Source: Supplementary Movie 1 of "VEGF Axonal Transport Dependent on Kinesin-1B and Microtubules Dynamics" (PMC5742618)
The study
The authors express fluorescently tagged VEGF, a growth factor best known for its action on blood vessels, in cultured hippocampal neurons from embryonic Sprague-Dawley rats. They film the living axons by confocal microscopy to ask how neurons handle the VEGF they make.

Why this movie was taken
It is part of the basic description of VEGF in untreated axons. Neurons were transfected with human VEGF165 fused to eGFP (green; marks the tagged VEGF). There is one panel, showing a stretch of axon from a 9-day-old culture, kept at 37°C; the cell body lies toward the left and the axon terminus toward the right. Axons were recognised by shape (thinner and longer than other neurites) and imaged more than 50 µm from the cell body. Frames are about 0.67 s apart; the printed clock runs from 0 to 111.56 s, although the caption gives 15 s, so the match of file to caption is not fully certain. Scale bar 5 µm.

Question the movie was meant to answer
How is the VEGF-eGFP signal distributed along the axon, and does its position change over time; if so, in which direction and how fast?

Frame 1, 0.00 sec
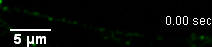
This hippocampal axon carries its VEGF-eGFP in discrete packets rather than as an even fill: faint puncta are strung along roughly 25 µm of the shaft, unevenly spaced, with little signal between them. VEGF165 has a signal peptide, so the neuron should make it in the endoplasmic reticulum, pass it through the Golgi and package it in membrane-bound carriers. The puncta fit such vesicles, although their sizes are blurred by the optics and one spot could hold several carriers.

In other neurons, secretory vesicles ride axonal microtubules, whose plus ends point toward the terminus. Kinesins drive them outward and dynein brings them back, typically at about a micrometre per second, with pauses; other vesicles stay parked, perhaps as a local reserve for release. The movie asks which of these behaviours VEGF carriers show.

At time zero the puncta differ in brightness, probably reflecting different cargo loads or focus. The brightest lies at the cell-body edge of the field, and a looser group sits toward the terminus, where the signal spreads off the single line, possibly at a varicosity, a branch or a crossing neurite. One frame cannot separate moving from stationary carriers, so direction and speed remain open.

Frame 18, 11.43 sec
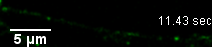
One VEGF-eGFP carrier now shows active transport, and it runs backward. A bright punctum stands out at the cell-body side of the loose terminus group at about 2 s, where only diffuse signal lay before, so it has probably moved into focus or separated from its neighbours. It travels about 1.4 µm toward the cell body, starting near 0.7 µm/s and slowing sharply after 3.4 s. It stalls by roughly 5.4 s and holds its place, within a fraction of a micrometre, through 11.43 s. Such a directed run followed by a stop is hard to explain by diffusion and fits dynein pulling on a microtubule, although no motor is labelled. The carrier may have stalled through motor detachment, opposing kinesin or tethering. It could be returning unreleased VEGF or carrying endocytosed protein; the tag cannot tell these apart.

The brightest punctum of the terminus-side group stays where it was, so it is a neighbour and not the source of the run. The brighter puncta along the shaft also mostly stay put, with small wobbles, as expected of parked carriers. So moving and stationary VEGF carriers coexist here; I see no clear outward run yet.

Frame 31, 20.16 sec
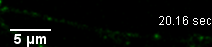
The stalled VEGF-eGFP carrier resumes its journey toward the cell body, so its earlier stop was a pause rather than permanent docking. It covers about 2.4 µm in this interval, at roughly 0.4–0.5 µm/s until about 14 s, then slows and nearly halts between about 16 and 19 s before creeping on again. The average is only about 0.3 µm/s, but the carrier never visibly reverses, which fits a dynein-driven run broken by pauses better than random drift.

The slow phase falls where a faint punctum had been sitting, so a parked organelle, a microtubule end or a local tether may have held the carrier up; this is a guess from position alone. The carrier looks dimmer and broader at the end, which could be a small focus change and need not mean VEGF release.

The bright punctum farther toward the cell body keeps its place, so the mobile and parked carriers still coexist, and I still see no clear outward run.

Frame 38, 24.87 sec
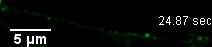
The VEGF-eGFP carrier pulls out of its slow phase and keeps heading for the cell body, advancing about 1.1 µm with no visible reversal. It creeps at roughly 0.15 µm/s until about 22.9 s, then speeds up to about 0.4 µm/s. This stop-and-go progress fits a cargo whose motors intermittently stall and re-engage, with dynein the likely driver.

As the carrier moves off, a faint punctum appears behind it, near where it had lingered. This supports the earlier idea that it slowed beside a parked organelle, though whether that organelle held it up is still a guess. The carrier could instead have shed a small fragment, but a faint spot seen there earlier favours simple overlap.

The carrier is compact and bright again, so its earlier dimming was probably focus or overlap rather than VEGF release. The bright punctum nearer the cell body remains parked, and I see no clear outward run.

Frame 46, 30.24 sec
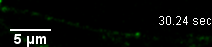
The VEGF-eGFP carrier keeps moving toward the cell body but loses speed again, covering about 1.2 µm. It runs at roughly 0.3 µm/s until about 27 s, then slows to about 0.17 µm/s by 30.24 s, with no clear reversal. Since it first stood out it has moved roughly 6.4 µm, a net rate a little above 0.2 µm/s. That is slow for a dynein cargo, largely because of its pauses and creeping phases; carriers of another secreted growth factor, BDNF, were reported at 0.1–1.4 µm/s in neurons (PMC4736975).

The slowdown comes as the carrier reaches a stretch of nearly continuous faint VEGF-eGFP on its cell-body side, perhaps closely packed vesicles or a tubular organelle. Crowding there could hinder it, but that is a guess.

The faint punctum left behind holds its place before fading, as a parked organelle would, though a shed fragment is not excluded. Its fading and the carrier's dimming coincide with weaker signal in the terminus-side group, so a focus change is likelier than release. The bright punctum nearer the cell body stays parked, and I still see no clear outward run.

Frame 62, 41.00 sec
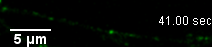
The VEGF-eGFP carrier works its way through the faintly labelled stretch and then accelerates, still toward the cell body. It advances about 3.2 µm: roughly 0.2 µm/s until about 37.6 s, then 0.5–0.55 µm/s to 41.00 s, with no visible reversal. Its net rate since the start is still about 0.25 µm/s, so dynein-like runs remain diluted by slow phases.

The faint VEGF-eGFP stays behind as the carrier passes, which fits resident vesicles or a tubule lying alongside its track, although shed material is not excluded. The carrier looks irregular while overlapping this signal, then compact and bright again, so it shows no sign of having emptied its cargo. It speeds up just as it leaves the brightest part of the stretch, as expected if something local there had slowed it. It then passes another faint resident punctum at full speed, however, so neighbours do not always hinder it, and a change in the engaged motors remains possible.

The faint punctum it overtook earlier becomes clearer again at its old place, and the terminus-side group brightens too, supporting focus as the reason for their dimming. The bright punctum nearer the cell body only jitters until just before 41 s. I still see no clear outward run.

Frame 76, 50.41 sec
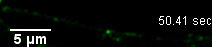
The VEGF-eGFP carrier loses its burst of speed and parks again. It gains only about 0.4 µm toward the cell body, nearly all by 44 s, then holds its place through 50.41 s while staying compact and bright. That fits motor detachment, a balanced tug-of-war or tethering, not emptying. It stops where a faintly labelled side process meets or passes beneath the axon, perhaps a branch point where microtubule tracks are interrupted; this is a guess.

A second punctum moves along that side process. It sits still until about 45.7 s, then covers roughly 1.3 µm by 49 s, at about 0.4 µm/s, toward the stalled carrier and the cell-body side. It is probably another transported carrier, but "retrograde" holds only if the process belongs to this axon.

Outward movement also begins. The punctum nearer the cell body is not permanently parked: it shifts almost 0.9 µm toward the terminus, mostly between 42 and 45 s, then rests, probably a short kinesin-driven step. From about 47 s the faint punctum that the main carrier overtook also starts toward the terminus, gaining some 0.4 µm. Neither is yet long enough to call a sustained run.

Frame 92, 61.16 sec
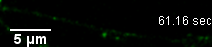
Both directions of transport now operate in this field. The faint VEGF-eGFP punctum that the main carrier overtook earlier runs steadily toward the terminus, about 1.8 µm between 50.41 and 57.80 s (roughly 0.25 µm/s), and then stops short of the terminus-side group, where it remains faintly visible. This is the first sustained outward run and fits kinesin-driven delivery. It moves about 0.3 µm to one side of the path the main carrier took, so it may ride a parallel track or lie in a closely apposed process; "outward" assumes the same axon.

The bright carrier stays stalled until about 55.8 s. It then advances some 0.3 µm toward the cell body and, from 57.8 s, slips sideways by about 0.4 µm, off the main shaft toward a faint resident spot by the side process. This fits a carrier shifting between tracks at a junction, although an axon bending or crossing over a neighbour could look similar, and so small a step does not show that it has entered the process.

The side-process punctum has parked again. The punctum nearer the cell body slips back about 0.2 µm, so its earlier outward step looks more like local shuttling than a run.

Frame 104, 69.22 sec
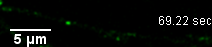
The VEGF-eGFP carrier breaks free of its stall and makes its longest fast run yet, about 4.5 µm toward the cell body. It barely moves until about 62 s, rejoins the main shaft, then accelerates from about 0.4 to nearly 0.9 µm/s. That approaches typical dynein speeds, so its earlier slowness probably reflected motor engagement or local obstacles rather than a fixed limit of this cargo. It stays compact and bright, with no sign of emptying. Its return to the shaft shows that the sideways slip was a brief detour around the apparent junction or crossing.

The punctum nearer the cell body also leaves its resting place just after 63.85 s and runs toward the cell body, covering about 5.5 µm by 69.22 s at roughly 1 µm/s. It can be followed from frame to frame past two faint resident puncta without stopping, and its old place is left dim. Parked VEGF carriers can therefore be remobilised, and the same dynein-like speed is available to a dimmer cargo. The two runs begin within about 2 s of each other, which could be chance or a shared trigger. The side-process punctum and terminus-side group stay put, excluding whole-field drift.

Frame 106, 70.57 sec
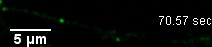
The VEGF-eGFP carrier continues its run toward the cell body but is already losing speed. It advances about 0.8 µm, at roughly 0.7 µm/s in the first half of the interval and 0.5 µm/s in the second, staying compact and bright with no reversal or sign of emptying. The slowing rests on only two steps, so it could mean fewer engaged dyneins, more drag or just normal variation within a run.

Near the cell-body edge, the punctum that had just run in catches up with a parked carrier, and the two become one compact spot within about 0.7 s, after a last step at about 0.9 µm/s. The joint spot then barely moves and is brighter than the parked carrier was alone, so the newcomer has most likely stopped there instead of moving on unseen. Overlap below the optical resolution looks the same as fusion, so docking beside the parked carrier is just as possible.

The side-process punctum stays parked. The faint signal in the terminus-side group changes shape from frame to frame without a traceable outward run.

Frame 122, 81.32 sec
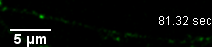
The VEGF-eGFP carrier drops back from its fast run into slow, almost unbroken transport toward the cell body. It gains about 2.5 µm, starting near 0.37 µm/s and easing to about 0.2 µm/s from 74 s on, with no visible stop or reversal. It stays compact and bright, so it has not visibly released its cargo. The deceleration suggested by the last two steps was therefore real. The same carrier has shown both speeds, so cargo size alone cannot set the pace; fewer engaged dyneins, opposing kinesin or local drag could. Its net rate since the start is near 0.23 µm/s.

The compact spot near the cell-body edge stays in place but becomes dimmer and less compact. That weakens the case for lasting fusion there, though a focus change could do the same. The side-process punctum remains parked.

The faint punctum that had run outward now turns back. After resting until about 74 s, it moves about 0.5 µm toward the cell body by 80 s. One carrier that goes both ways probably bears both kinesin and dynein, although it is dim while parked and its identity is less secure there. The brighter puncta of the terminus-side group come into better focus but hold roughly their places.

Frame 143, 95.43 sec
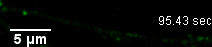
The VEGF-eGFP carrier settles into its slowest sustained advance, moving about 2.1 µm toward the cell body at an average of 0.15 µm/s. It almost stops near 85 s, averages about 0.1 µm/s until 89.4 s, rises to about 0.25 µm/s until 92 s, then slows again, with no reversal. Such persistent creeping suggests a motor still engaged, probably dynein, but working against drag or opposing kinesin.

The carrier overtakes a faint VEGF-eGFP punctum that lay ahead of it. That spot sits slightly to one side of the carrier as they draw level near 88.7 s, then lies behind, having moved little. Here a resident organelle beside the track explains the trailing signal better than shed material. The carrier is slowest while alongside and speeds up once past, so the neighbour may have hindered it. Another punctum ran past the same spot at about 1 µm/s some 20 s before, however, so it is no fixed barrier.

The carrier dims somewhat but stays compact; the parked side-process punctum dims too, so focus or bleaching is likelier than release. The faint punctum that ran outward earlier keeps creeping back toward the cell body, about 0.6 µm at 0.05 µm/s. I see no traceable outward run.

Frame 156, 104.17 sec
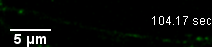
The VEGF-eGFP carrier's slow creep gives way to a near-stall, followed by a small step toward the cell body. It gains only about 0.5 µm: roughly 0.1 µm by 99.5 s, slightly more by 102.8 s, then about 0.25 µm in the last 1.3 s, near 0.2 µm/s. It stalls close to where a faint resident punctum had sat, but that alone does not show what held it. The direction does not change, so a motor has probably been held back or briefly detached and then re-engaged; the final step is too short to call a new run. Since it first stood out the carrier has covered about 21 µm, so its net rate has fallen to about 0.2 µm/s.

The carrier dims and broadens around 101–103 s but partly recovers by 104.17 s, which argues against emptying by release. The terminus-side group does not dim at the same time, so the carrier itself, or this part of the axon, probably left the focal plane briefly.

The side-process punctum flickers and is barely detectable at the end. Focus loss, bleaching or release could each explain that. The faint punctum that had crept back has now nearly stopped, the terminus-side puncta hold roughly their places, and I see no traceable outward run.

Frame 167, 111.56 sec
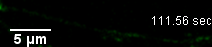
The VEGF-eGFP carrier re-engages and runs steadily toward the cell body, so the step before was the start of a new run. It covers about 2.3 µm by 110.22 s at 0.3–0.45 µm/s, without a stop or reversal, and reaches the edge of the field. It brightens again as it goes, so its earlier dimming was not emptying. By 111.56 s it can no longer be separated from resident signal at the edge, so arrest, fusion or exit are all possible.

The side-process punctum reappears near its old place, which favours focus over release or bleaching. The terminus-side group shows no clear net movement.

Overall, VEGF sits in discrete, mostly resident puncta. The best-followed carrier travels about 23 µm retrogradely at roughly 0.2 µm/s net, probably by dynein, and a second punctum made a retrograde run at about 1 µm/s. Outward movement stays sparse: one short step and one slow run that was partly undone. A 15 s duration would put the fastest runs near 6–8 µm/s, implausible for dynein, so the printed clock fits better.

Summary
This axon holds its VEGF-eGFP in discrete puncta, probably membrane-bound carriers made through the secretory pathway. Most stay near their places, both along the shaft and in the terminus-side group, while a few are carried along the axon. The best-followed carrier emerges at the edge of the terminus-side group at about 2 s and travels toward the cell body. It pauses from about 5 to 11 s, advances in stop-and-go fashion to 41 s, then largely stalls until about 62 s beside an apparent junction or crossing, with a brief sideways detour. It then runs about 4.5 µm by 69 s, reaching nearly 0.9 µm/s, and creeps at about 0.1–0.3 µm/s for most of the next 25 s. After a near-stall around 96–103 s it runs again and reaches the cell-body edge at about 110 s. A second, long-parked punctum runs about 5.5 µm toward the cell body from 64 s at about 1 µm/s. Dynein on microtubules is the likely driver, although no motor was labelled. The main carrier's lasting brightness gives no sign of cargo release.

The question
The movie answers the question partly. Distribution is clear: VEGF-eGFP is punctate and uneven, with faint, nearly continuous stretches (0.00 and 111.56 s). Position does change for some puncta. The main carrier moves toward the cell body, about 23 µm at roughly 0.2 µm/s net, from near zero to 0.9 µm/s (compare 2.02, 24.87, 61.16, 81.32 and 110.22 s). Outward transport is slow and short here: one dim punctum moves about 2.2 µm from about 47 to 58 s, near 0.25 µm/s at most of that time, rests, then creeps back about 1.1 µm between 74 and 95 s. No fast outward run could be found, although a companion movie of another axon shows outward runs near 1 µm/s, so the lack belongs to this stretch and time and is not a rule for VEGF carriers. One axon cannot give the balance of directions or a typical speed. Speeds assume the printed clock, which conflicts with the caption; in the companion movie, at the same frame interval, clock and caption agree.

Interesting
First, one carrier shows about a tenfold range of moving speeds without visible reversal. Its number of engaged dyneins, opposing kinesin or local drag may vary. Several slow phases fall beside faint resident puncta, but others do not, and over the whole path the link is no stronger than chance. I am confident of the speed changes, not the cause. Partial dynein or kinesin inhibition with faster tracking could test this.

Second, the carrier stalls and sidesteps at an apparent junction (about 44–62 s; see 61.16 s). Interrupted or switching microtubule tracks could explain it, as synaptic vesicle precursors in worm axons pause at microtubule ends (PMC7873188), but a crossing neurite is possible; I am moderately sure that the place matters. Labelling microtubules and a membrane fill, and mapping repeated stalls, would help.

Third, a long-parked punctum nearer the cell body shifts almost 0.9 µm outward (42–45 s), then runs toward the cell body after 63.85 s and stops beside another parked carrier. Parked VEGF may be a mobilisable reserve. I am fairly confident of the movement, because it can be followed in every frame, but not of its purpose or of any fusion at the end. Photoconverting single parked puncta, with and without stimulation, would test this, and a pH-sensitive tag would report release.

